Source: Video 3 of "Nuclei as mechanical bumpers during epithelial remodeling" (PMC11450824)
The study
The authors film living early Drosophila embryos during germband extension (GBE), when columnar epithelial cells intercalate and the tissue elongates along the anterior-posterior axis. They measure nuclear shape and position, and compare control embryos with embryos altered genetically or by drug injection.

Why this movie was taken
It is part of the basic description of nuclei in control embryos. One panel, labelled "control", shows a given imaging plane by spinning disk confocal; nuclei are presumably marked with RFP:NLS, the nuclear marker used in the paper. The overlay colour codes the depth of each nucleus's midplane from the apical surface: hotter (red) is more apical, cooler (blue) more basal, yellow in between. Colour does not report fluorescence intensity. A nucleus that leaves the plane completely is not displayed from then on. Grey nuclei around the coloured patch are probably not analysed (not stated). Frames are 15 s apart; the printed clock runs from -5.00 to 34.75 min, with 0 min taken as GBE onset. Scale bar 10 µm.

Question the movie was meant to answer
Where do nuclei lie along the apical-basal axis over the course of tissue extension, and does this change with time?

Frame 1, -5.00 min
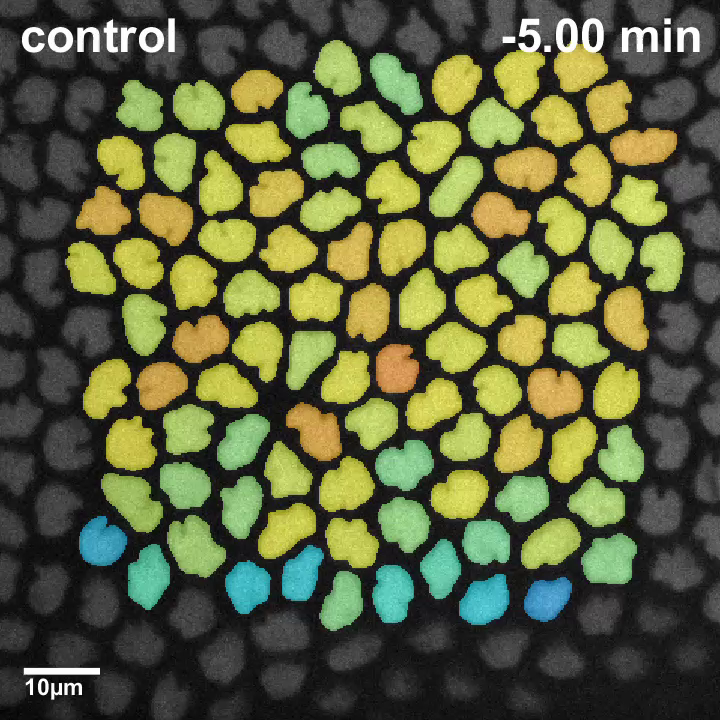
This is the germband epithelium of the early Drosophila embryo, a single layer of tall columnar cells, each with one nucleus, presumably marked here by RFP:NLS filling the nucleoplasm. Other work shows that this tissue elongates when cells swap neighbours, driven largely by planar-polarised actomyosin at their junctions, and that microtubules are needed to move nuclei out of an initially common apical plane [PMC12697561]. A nucleus nearly as wide as its cell must fit within a column that is about to be reshaped, and the movie asks whether nuclei hold their depth as that happens.

Five minutes before the printed onset of extension, the nuclei form a nearly level, closely packed layer. Each is roughly 6-8 µm across, separated from its neighbours by only thin strips of unlabelled cytoplasm and cortex. Most lie at similar intermediate depths, with modest cell-to-cell differences: a few sit more apically, often beside deeper ones. Along one margin of the tracked patch, several nuclei are clearly more basal, perhaps reflecting tissue movements near the ventral midline, or residual embryo curvature. Many nuclei are notched or lobed rather than round, so their envelopes are probably indented, possibly by centrosomes or microtubules, neither of which is labelled. Nuclear dispersal in depth is therefore still limited.

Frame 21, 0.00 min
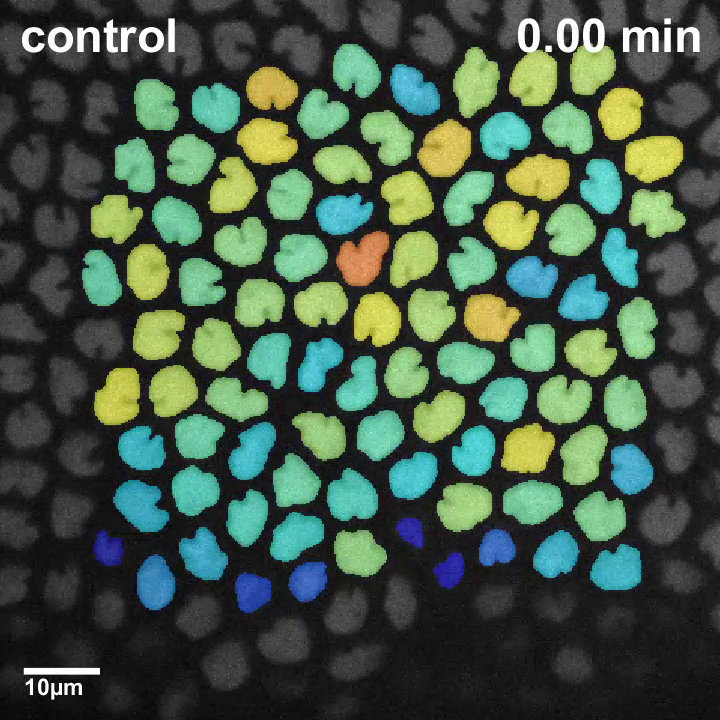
Nuclei are leaving their shared level before extension begins: about nine in ten of those followed shift basally, at a steady pace from the first minute, and neighbours increasingly settle at different depths. It is not uniform: in the middle of the patch, one nucleus moves further apically while an adjacent one sinks, and elsewhere a nucleus becomes more apical beside one that becomes clearly basal. Cells keep their neighbours, so this dispersal cannot result from intercalation. It may instead reflect crowding, with wide nuclei slipping past one another in depth, or motor-driven positioning; neither is tested here.

The margin nuclei sink furthest, some shrinking to small sections as they leave the plane, and several drop out of the tracked set. That regional trend fits deformation of nearby tissue, probably ventral. Many nuclei now show smoother contours with one pronounced cleft, although a fixed plane cutting closer to the apical end of sinking nuclei could contribute.

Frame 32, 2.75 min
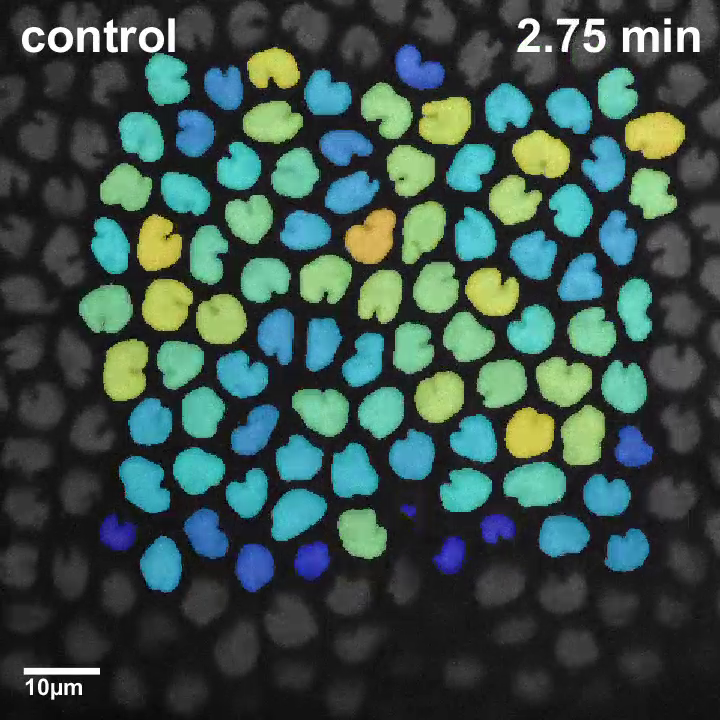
The nuclei keep moving basally, but the sheet they sit in is not yet lengthening: along the axis that will extend it narrows by about 1%. The spread in depth, already wide at 0 min, does not grow further, because many of the shallower nuclei sink as well. Most nuclei drop gradually, including the most apical one in the middle of the patch, while the intermediate nucleus beside it becomes clearly basal. A few resist or rise slightly, so a shared change in cell height or a drifting surface reference cannot explain everything. Deep nuclei now occur in small clusters as well as singly, so they do not simply alternate with shallow ones. Sinking in clusters could reflect local packing or shared tension, but neither is visible. Tracked nuclei still keep their neighbours, so early sinking needs little intercalation.

Many nuclei retain a single deep cleft, even apical ones, making a purely optical explanation less likely. The sheet also shifts about 3 µm away from the basal margin, whose ventral identity remains unconfirmed; nuclei lost at the opposite edge were at intermediate depth, so that loss need not mean sinking.

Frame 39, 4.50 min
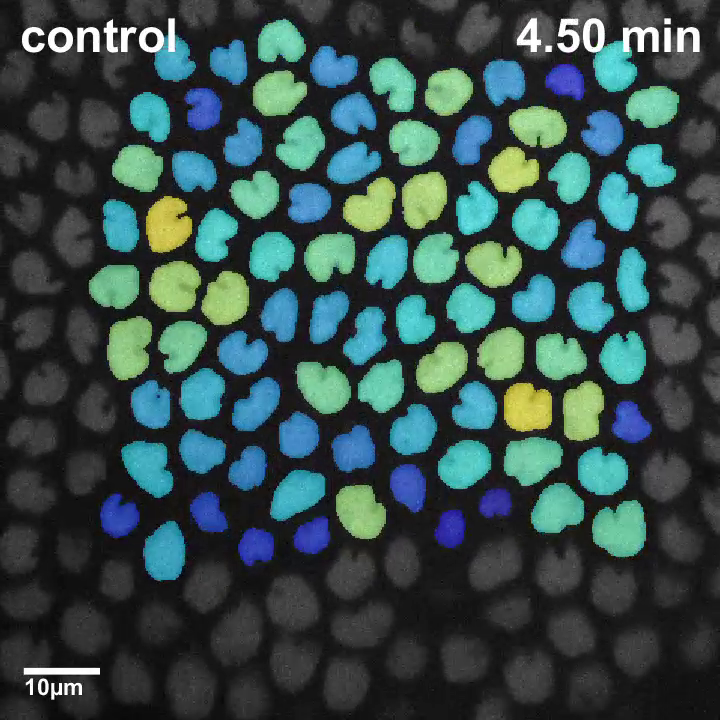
The nuclear layer keeps drifting basally and evens out somewhat, because shallow nuclei sink more than deep ones, but each nucleus follows its own course, and some reverse. The most apical nucleus in mid-patch descends steadily towards its neighbours' depth, while one just beside it sinks from upper-intermediate to clearly basal, much faster than the cells on either side of it. A few cells away, one basal nucleus rises slightly as others nearby deepen. Neighbours stay largely the same, so these paths again need no cell exchange. Crowded nuclei may be pushing past one another, or forces inside each cell may differ; the movie cannot separate these.

Along the margin that sank earlier, several nuclei now rise: one barely in the plane regains a sizeable section, and two at one end reach intermediate depth. Unanalysed nuclei beyond also sharpen, so recovery of regional tissue shape or tilt is more likely there than independent nuclear migration. The margin's earlier descent was therefore at least partly reversible. The sheet also shifts another 3 µm or so away from this margin, and narrows by about 2% along the axis that will later lengthen.

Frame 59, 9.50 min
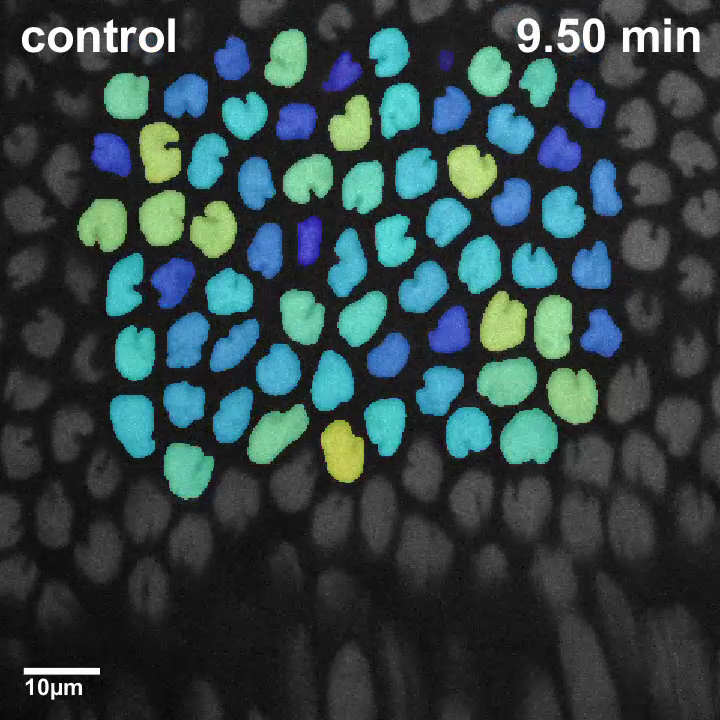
Nuclei keep sorting into different depths while the sheet is stretched across, not along, the axis it will later extend. It lengthens by about 7-9% in its middle and lower parts toward the margin that sank, and narrows about 4% at right angles. Beyond that margin, unanalysed nuclei become spindle-shaped along the same direction, and by 9.50 min a dark gap opens where tissue has dropped out of the plane. This is probably the ventral furrow: in other embryos the invaginating mesoderm stretches the neighbouring germband dorsoventrally just before and as extension starts [PMC11081494]. No mesoderm marker confirms it, and the sheet's own shift of about 10 µm away from the gap may be the embryo rolling.

On one side of the patch, several nuclei at upper-intermediate depth sink steadily, while apical ones beside them nearly hold their level. In one adjacent pair the depth ranks reverse: one nucleus falls from mid-depth to strongly basal as its neighbour rises. Such local exchanges argue against a uniform change in cell height and fit crowded nuclei yielding past one another, or cell-specific motor forces.

The lower margin's recovery strengthens after about 7 min: one nucleus that had almost left the plane climbs from very basal to mid-depth in about 2.5 min, though other basal ones have dropped out. Many nuclei lost there simply left the field.

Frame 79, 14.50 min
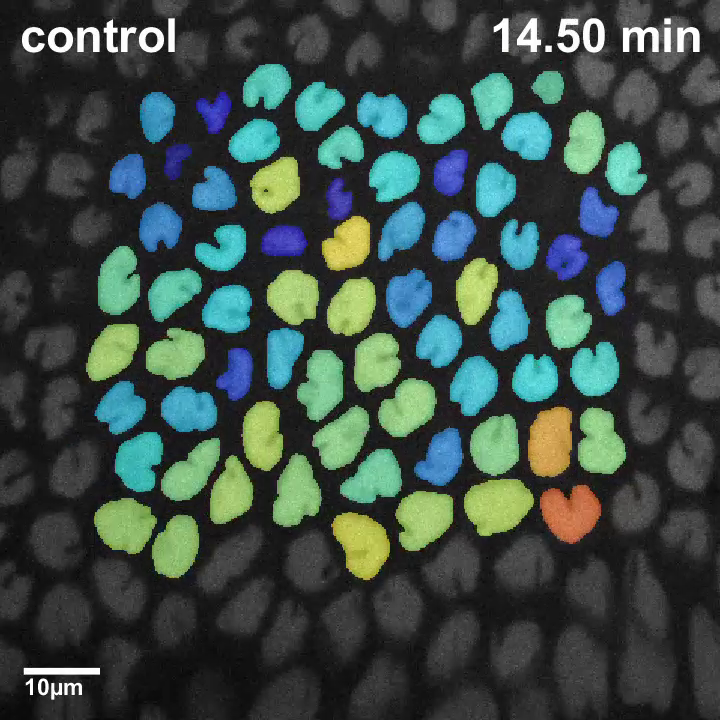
The basal trend has now partly reversed in the lower half of the patch. Nuclei there rise while others elsewhere stay or become deeply basal, so the spread in depth widens. One nucleus near the lower margin climbs steadily from upper-intermediate to the most apical level seen so far. Its neighbour follows mainly after 12.5 min, although the cell beside that one sinks. Farther up, two adjacent nuclei swap depths, one rising from strongly basal as the other descends. A regional change in cell height or tilt probably adds to such local yielding or motor-driven movement.

Tissue elongation begins here: the earlier narrowing along this axis stops at about 10 min, and by 14.50 min the patch is about 13% longer. A companion movie of the same embryo, frame for frame, places the onset of extension at this clock's 10.00 min, so the nuclei dispersed in depth well before the tissue lengthened. At the same time the sheet reverses and moves roughly 16 µm toward the lower margin, where the dark gap shrinks and more rounded nuclei enter the plane. That fits ectoderm drawn toward a ventral furrow as it closes, though no marker confirms which side is ventral.

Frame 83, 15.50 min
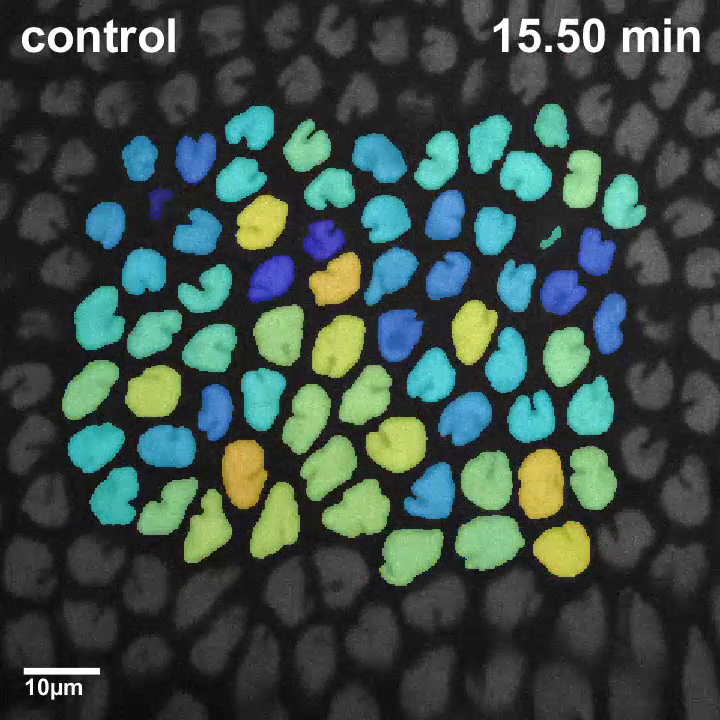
Nuclei at the lower margin now give back some of their apical rise, while many just inside it keep climbing. The most apical nucleus holds its depth until 15.00 min, then drops two steps in about half a minute and loses its open cleft. Its two margin neighbours sink slightly together with it, which suggests a shared change in local surface or cell height, although the steepest drop belongs to one cell. Farther along, one nucleus climbs from upper-intermediate to among the most apical, and several nearby rise modestly. In the upper patch some deep nuclei rise, while one basal nucleus shrinks almost out of the plane, so neighbours still differ widely in depth.

The epithelium elongates by roughly 4-5% across the patch and narrows about 2% at right angles, consistent with convergent extension, without an obvious neighbour exchange. The sheet shifts another 5 µm toward the lower margin. The three nuclei dropped there were fairly apical and large, so their loss need not mean sinking.

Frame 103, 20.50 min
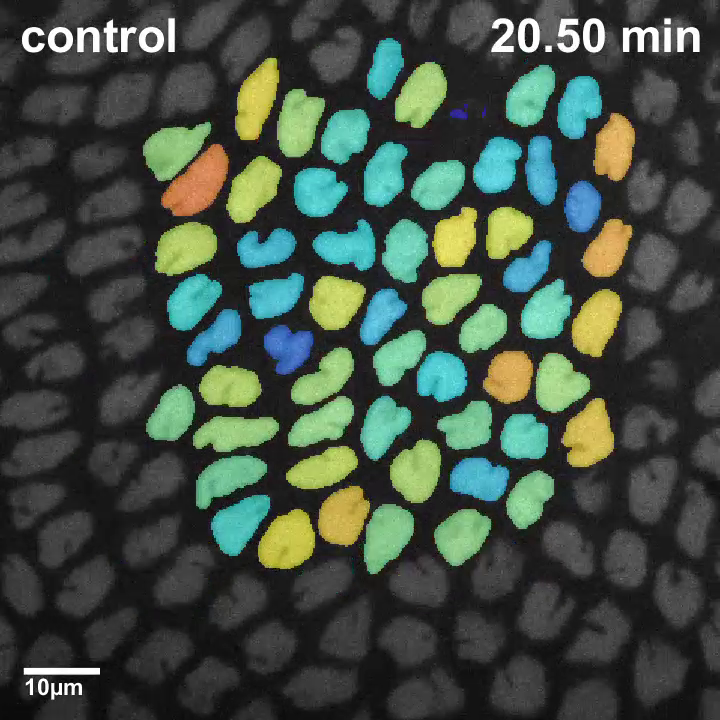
The epithelium enters fast convergent extension, and nuclei rise as it does. In five minutes the patch becomes about 44% longer and 20% narrower. Stretching alone would leave neighbouring nuclei about 1.8 times farther apart along the axis than across it; yet their spacing, which leans to about 1.14 at 17.50 min, is back near 1.0 by 20.50 min. Cells must therefore be changing neighbours, although membranes are unlabelled and few exchanges can be followed through a moving field. Many nuclei become oval or flattened, some about 10 by 4-5 µm, and lose open clefts; deforming cells probably squeeze them.

The earlier basal trend reverses in nearly every nucleus followed throughout, whatever its starting depth. A basal nucleus beside a very apical one climbs to intermediate depth, mainly after 18.00 min. In mid-patch, a lobed nucleus sinks until about 18.75 min, then rises and regains section area, while its neighbour climbs from intermediate to upper-intermediate. A shared change in cell height or tissue depth probably adds to cell-specific movements. Neighbours still differ in depth.

The sheet travels roughly 35 µm obliquely, carrying nuclei out while new ones join the analysed patch. Several apical margin nuclei are newcomers, so the overall apical shift partly reflects changed sampling.

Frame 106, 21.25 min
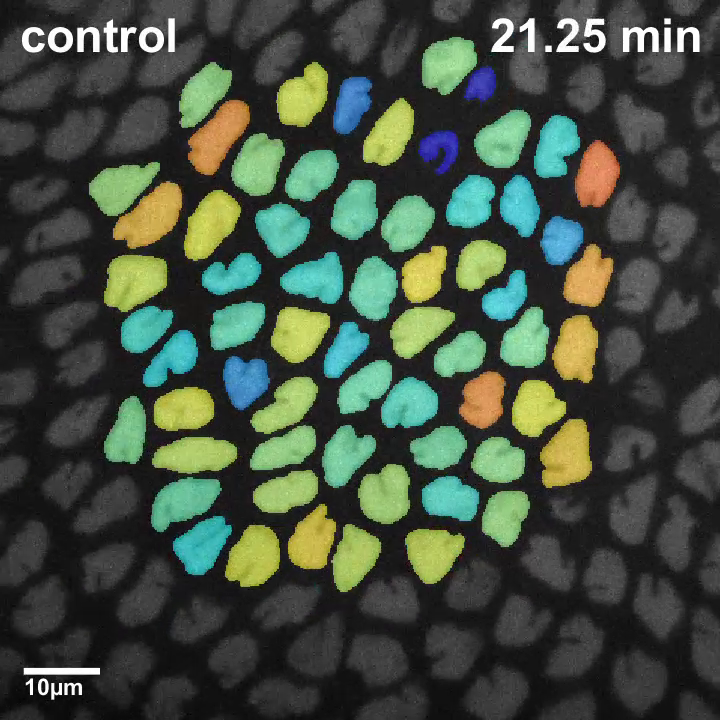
The epithelium is now in fast convergent extension. In 45 s, widely spaced nuclei move about 6-7% farther apart along the extension axis and about 4% closer across it, with no clear neighbour exchange among the tracked nuclei. Cell stretching or early junction remodelling could both contribute, since no membrane is labelled. The whole sheet also flows about 6-7 µm obliquely.

Nuclei meanwhile keep rising, most consistently the basal ones in mid-patch. The deepest lobed nucleus comes up gradually, the one just above it goes from basal to intermediate, and several other deep nuclei rise by about a step. Some already apical ones rise too. The shared, steady climb suggests a tissue-wide change in depth or cell height. However, one nucleus at the upper edge sinks, and an apical one at the left margin rises briefly and then falls, so cell-specific forces or crowding still act.

A nearly lost nucleus regains a crescent-shaped section but remains among the deepest, so leaving the plane can be reversible.

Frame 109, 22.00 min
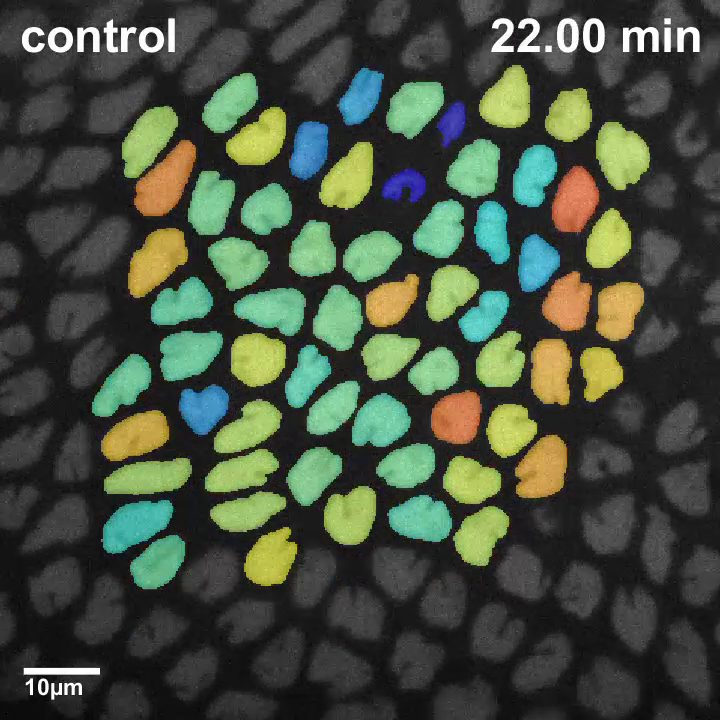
The epithelium continues its fast convergent extension: in another 45 s, widely spaced nuclei move about 5-8% farther apart along the extension axis and 3-6% closer across it, without a clear neighbour exchange among those tracked. One flattened nucleus reaches about 11-12 by 4-5 µm, consistent with its cell being stretched, though no membrane shows this.

The apical climb persists and spans different starting depths. Several adjacent basal or intermediate nuclei in mid-patch rise steadily to mid-depth, while three upper-intermediate ones become clearly apical. Such coordinated movement still favours a shared change in cell height or tissue depth. It is incomplete, however: the heart-shaped basal nucleus nearly stalls, the crescent-shaped one stays very deep, and one near the lower-left edge sinks as its neighbour rises. Along the upper margin a newly tracked nucleus drops from basal-intermediate to basal within 30 s. Local crowding or cell-specific forces therefore probably maintain the spread in depth, even as many nuclei move apically.

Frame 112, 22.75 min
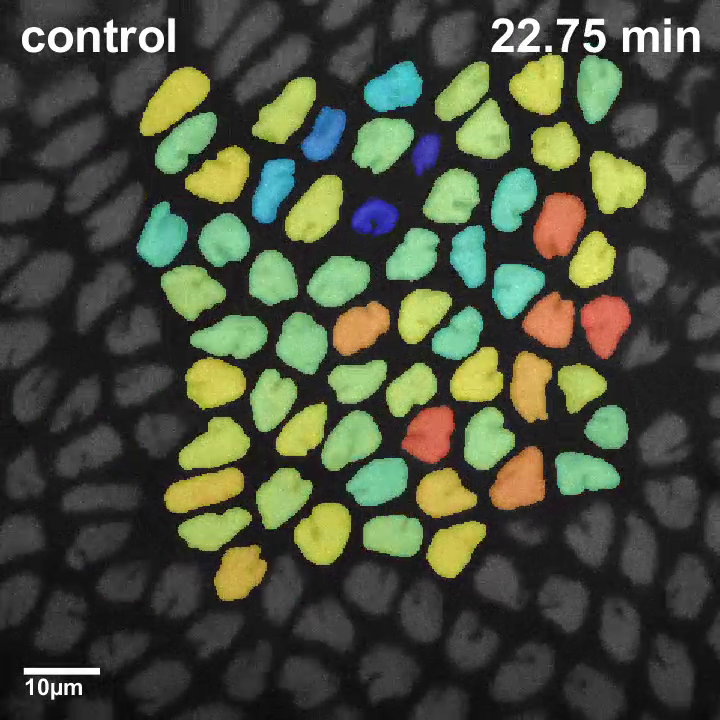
The nuclear climb continues as the epithelium keeps converging and extending, but local exceptions show that the cells are not simply moving together. The patch lengthens by another 7-8% along the extension axis, less near the lower margin, and narrows about 5% across it. In the upper patch two nuclei lying one after the other along the axis drift apart while the two on either side of the gap draw together, a neighbour exchange probably in progress. In mid-patch, nuclei starting from several depths rise: one basal nucleus gains a clear step, and one passes from mid-depth to upper-intermediate. The heart-shaped nucleus resumes climbing after its near-stall, then leaves the tracked set while rising.

Beside the very apical nucleus in the lower half, which holds or rises slightly, its neighbour sinks steadily from upper-intermediate to mid-depth; a few near both side margins also descend. A shared change in cell height could raise most nuclei, while crowding or cell-specific motor forces probably drive these opposing paths.

The crescent-shaped nucleus closes into a ring and then almost fills in while remaining among the deepest. The plane probably now cuts past its cleft, though true reshaping is possible.

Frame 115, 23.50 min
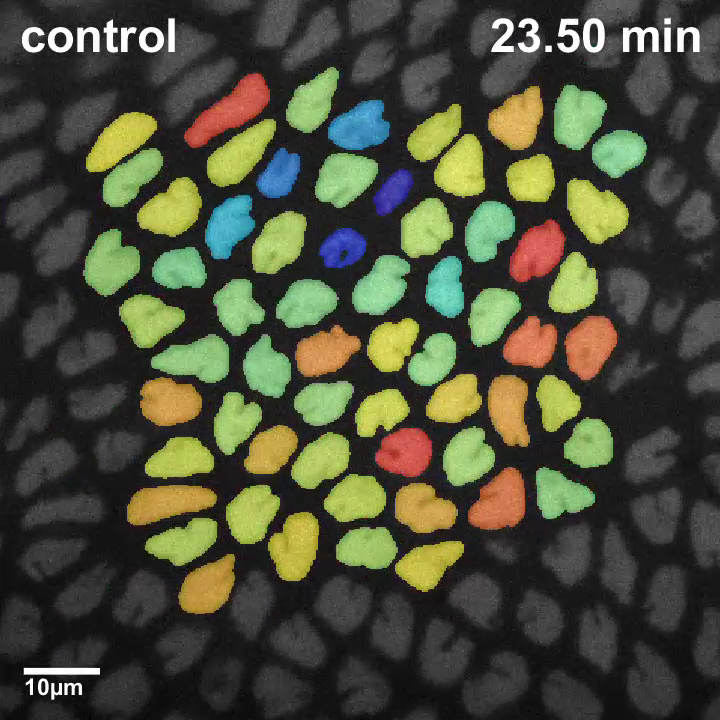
As fast convergent extension continues, the nuclear layer keeps climbing but stays dispersed in depth. Widely spaced nuclei separate by another 6-8% along the extension axis in the upper and middle patch, about 5% lower down, and close by 4-7% across it, without a neighbour exchange clearly completed in this short interval.

The strongest rises are in basal-to-intermediate nuclei: two neighbours in mid-patch reach mid-depth, and one beside the very apical nucleus jumps to upper-intermediate, mainly around 23.25 min. Several already shallow nuclei rise a step. The two deepest stay put, and one at the upper edge sinks clearly by 23.00 min. A shared change in cell height could therefore lift most nuclei, while crowding or cell-specific forces hold others down.

A newly tracked nucleus, about 14 by 5 µm, climbs to the most apical level in 30 s, probably while squeezed in a stretched cell. The ring-shaped deep nucleus reopens its cleft without obvious depth change, weakening my earlier suggestion of lasting closure.

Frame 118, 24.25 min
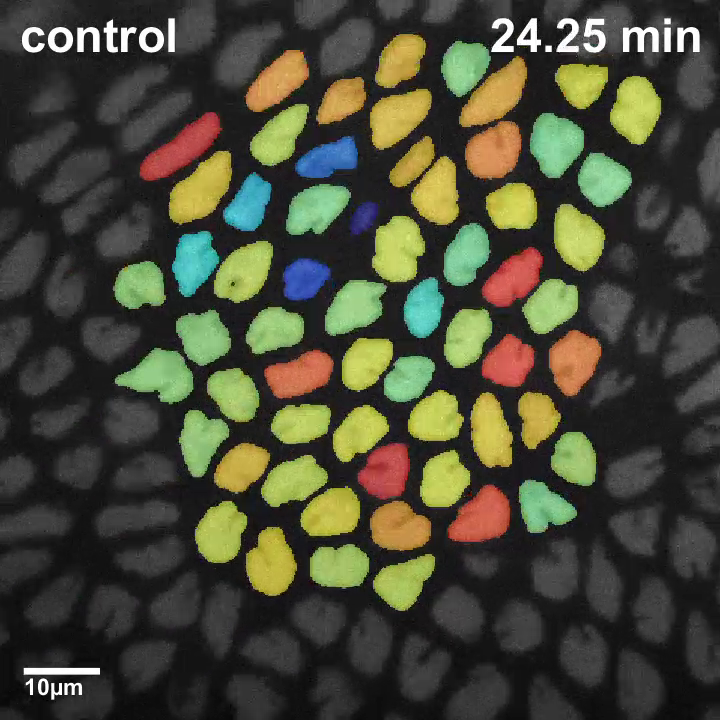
The epithelium keeps converging and extending, but its nuclei no longer climb so uniformly. Widely spaced nuclei separate by another 4-6% along the extension axis and close by 2-5% across it. Neighbour exchange contributes: beside the most apical nucleus, the pair lying across the axis moves closer together than the pair lying along it, and a similar switch occurs around a deep nucleus farther up. Spacing between neighbours is still about equal in both directions despite the continuing stretch.

Many nuclei still rise, including one beside the most apical nucleus in the lower half, which goes from mid-depth to upper-intermediate. Next to it, an adjacent pair swaps ranks: an elongated apical nucleus sinks while its neighbour rises. Among the deep nuclei, one climbs a step as the one above it sinks slightly, and the deepest shrinks to about 4 by 3 µm, nearly leaving the plane. Such opposing paths favour local crowding or cell-specific forces over a shared change in cell height, which may still add to the climb.

The ring-shaped nucleus closes again and rises slightly, so its opening probably varies with how the plane cuts its cleft. Dropped left-margin nuclei and mostly apical newcomers above again change the sample.

